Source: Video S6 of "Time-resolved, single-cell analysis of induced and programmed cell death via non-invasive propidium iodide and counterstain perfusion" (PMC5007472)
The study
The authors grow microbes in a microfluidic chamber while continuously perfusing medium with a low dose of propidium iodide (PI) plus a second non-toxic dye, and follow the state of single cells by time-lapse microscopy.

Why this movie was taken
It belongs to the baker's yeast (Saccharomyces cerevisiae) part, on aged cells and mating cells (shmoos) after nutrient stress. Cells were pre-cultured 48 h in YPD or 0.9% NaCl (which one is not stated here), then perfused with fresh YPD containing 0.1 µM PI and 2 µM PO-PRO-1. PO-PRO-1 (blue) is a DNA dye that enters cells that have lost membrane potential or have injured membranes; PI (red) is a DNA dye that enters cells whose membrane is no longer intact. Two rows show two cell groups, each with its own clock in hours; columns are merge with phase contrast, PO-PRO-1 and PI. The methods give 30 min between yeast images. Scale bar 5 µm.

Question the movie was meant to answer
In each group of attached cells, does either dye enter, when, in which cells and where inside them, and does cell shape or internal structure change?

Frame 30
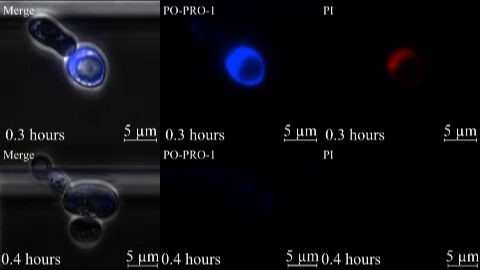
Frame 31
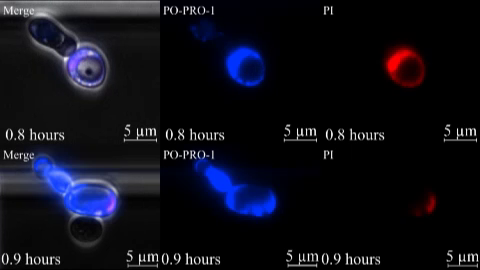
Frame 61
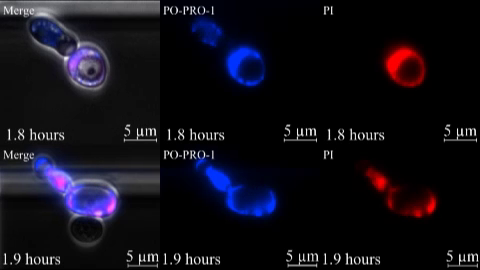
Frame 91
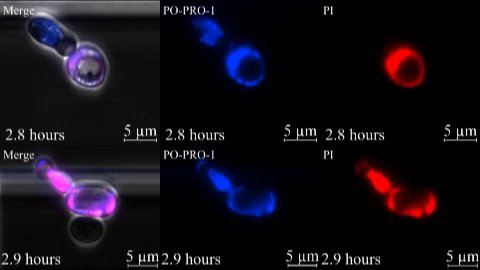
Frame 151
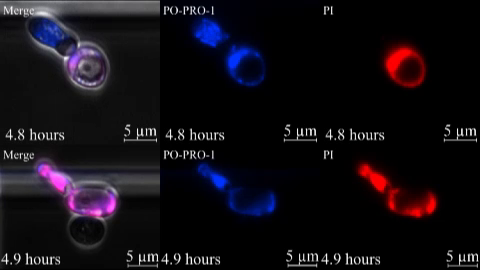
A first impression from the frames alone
PO-PRO-1 enters three linked cells within one interval, but PI then enters them one after another along the chain. Seen: the three cells are nearly dye-free at 0.4 h and all strongly PO-PRO-1 positive at 0.9 h, apart from a faint earlier gain in the broad cell. PI starts at the broad cell's end away from the chain (0.9 h), reaches the middle cell clearly by 1.9 h and fills the end cell only by 4.4 h. The fourth attached cell excludes both. Inference: loss of potential may be shared, as expected if the chain has open or recently open necks, while physical permeability is settled cell by cell. Alternatively PO-PRO-1 itself passes through shared cytoplasm from one leaky cell. The contrast between a joint first step and a stepwise second step could separate electrical from structural failure.

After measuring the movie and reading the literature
Linked dying yeast stain blue together, red stepwise
In one chain of attached dying yeast cells a blue dye appeared in three cells within the same half-hour while a red dye reached them in order over about an hour, but the movie cannot tell whether this is one shared leak filling slowly or three cells failing in turn, and the paper already describes the pattern.

The lower row holds a broad, a middle and an end cell in a line, with a fourth cell attached that excludes both dyes and grows. Nearly dark at 0.4 h, all three line members are blue at 0.9 h. This is one event in one chain, at one image per 30 min, with the blue display clipped over 93% of the middle cell. 'Together' means within half an hour; the broad and middle cells already had a faint gain.

Red PI is seen at the broad cell's far pole at 0.9 h, the middle cell at 1.4 h and the end cell at 1.9 h. The first reader's 4.4 h for the end cell is wrong: PI is flat there from 2.4 to 3.9 h, and at 4.4 h both dyes jump, as movement, condensation or focus would give.

The cause is untested. Voltage, neck continuity and leak position cannot be read from these files. PI is uneven inside the broad cell at 0.9 h, and this survives, weaker, when an offset is added for the cut-off display floor. The top-row aged cell likewise fills from one side before evening out by 1.3 h. So PI timing is not a clean per-cell switch. That favours slow spread of dilute PI from a leak, possibly through open necks. But three measurements speak against a front through necks: the middle cell overtakes the broad cell's near side by 1.9 h; in Video S3 PI fills the daughter and is zero throughout the blue mother at 3.9 h; and in Video S5 PI dips at the neck and rises beyond it. At most 1 of 3 linked groups fits such a front. Cell-by-cell permeability and simultaneous leaks of different size both remain open.

The joint-blue, stepwise-red pattern repeats in Video S3, the only other movie opened that shows both dyes. It is absent in the top-row pair: the shmoo's blue rises gradually from 12 at 0.1 h to 212 at 5.8 h, while its partner is bright throughout, and its PI begins only at 5.8 h.

The source paper already reports it. Fig. S10d, showing these cells, says PI 'transitioned from the mating cell to the associated shmoo', and the supplement gives simultaneous potential loss with daughter-then-mother PI for Fig. S10c; Fig. 5 shows a connected pair blue before PI spreads from the neck. What is left is a caution: with different dye doses, clipped panels and 30 min sampling, dye order does not separate electrical from structural failure.

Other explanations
(a) Shared first step (loss of potential or limited permeability), then PI permeability cell by cell, about 0.25. For: order of PI; the S3 step at the neck; the S5 dip at the neck. Against: PI is uneven inside one cell, so PI timing is not purely a per-cell switch; PO-PRO-1 is a DNA dye at 20-fold higher dose, not a direct voltage readout. (b) All three membranes leak in the same interval; PI order reflects leak size, nucleic acid and the display floor, about 0.3. For: clipping and zero floor, fast middle-cell rise. Against: nothing decisive. (c) Display or focus artefact for the whole order, about 0.05: fits the 4.4 h jump in both channels, not the order at 0.9-2.4 h. The first reader's text itself named shared cytoplasm as an alternative.

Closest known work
PMC5007472 (opened, source): states the same joint-blue, stepwise-red pattern for Fig. S10c and PI passage for this chain in Fig. S10d; left over are only per-cell times in this chain and the uneven PI inside cells. PMC8703914 (opened in part): wsc1 zygotes die soon after cytoplasmic transfer and stain with PI; same in that fused partners die, differs in being a mutant, endpoint PI and no second dye. PMC5910485 (not opened; search text only): YO-PRO-1, propidium and calcein enter electropermeabilised mammalian cells in different patterns.

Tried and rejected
My first top-row regions and first rim mask (caught label text) missed the cells; both are discarded and replaced by a check. PI/PO-PRO-1 normalisation: unusable, blue is clipped in the middle cell. The 4.4 h end-cell jump as PI entry: rejected, both dyes jump. A general claim that PI crosses necks as a front: rejected after S3 and S5 profiles. Searches for dye or death passing between attached yeast gave no closer paper than the source; searches cover titles and abstracts only.

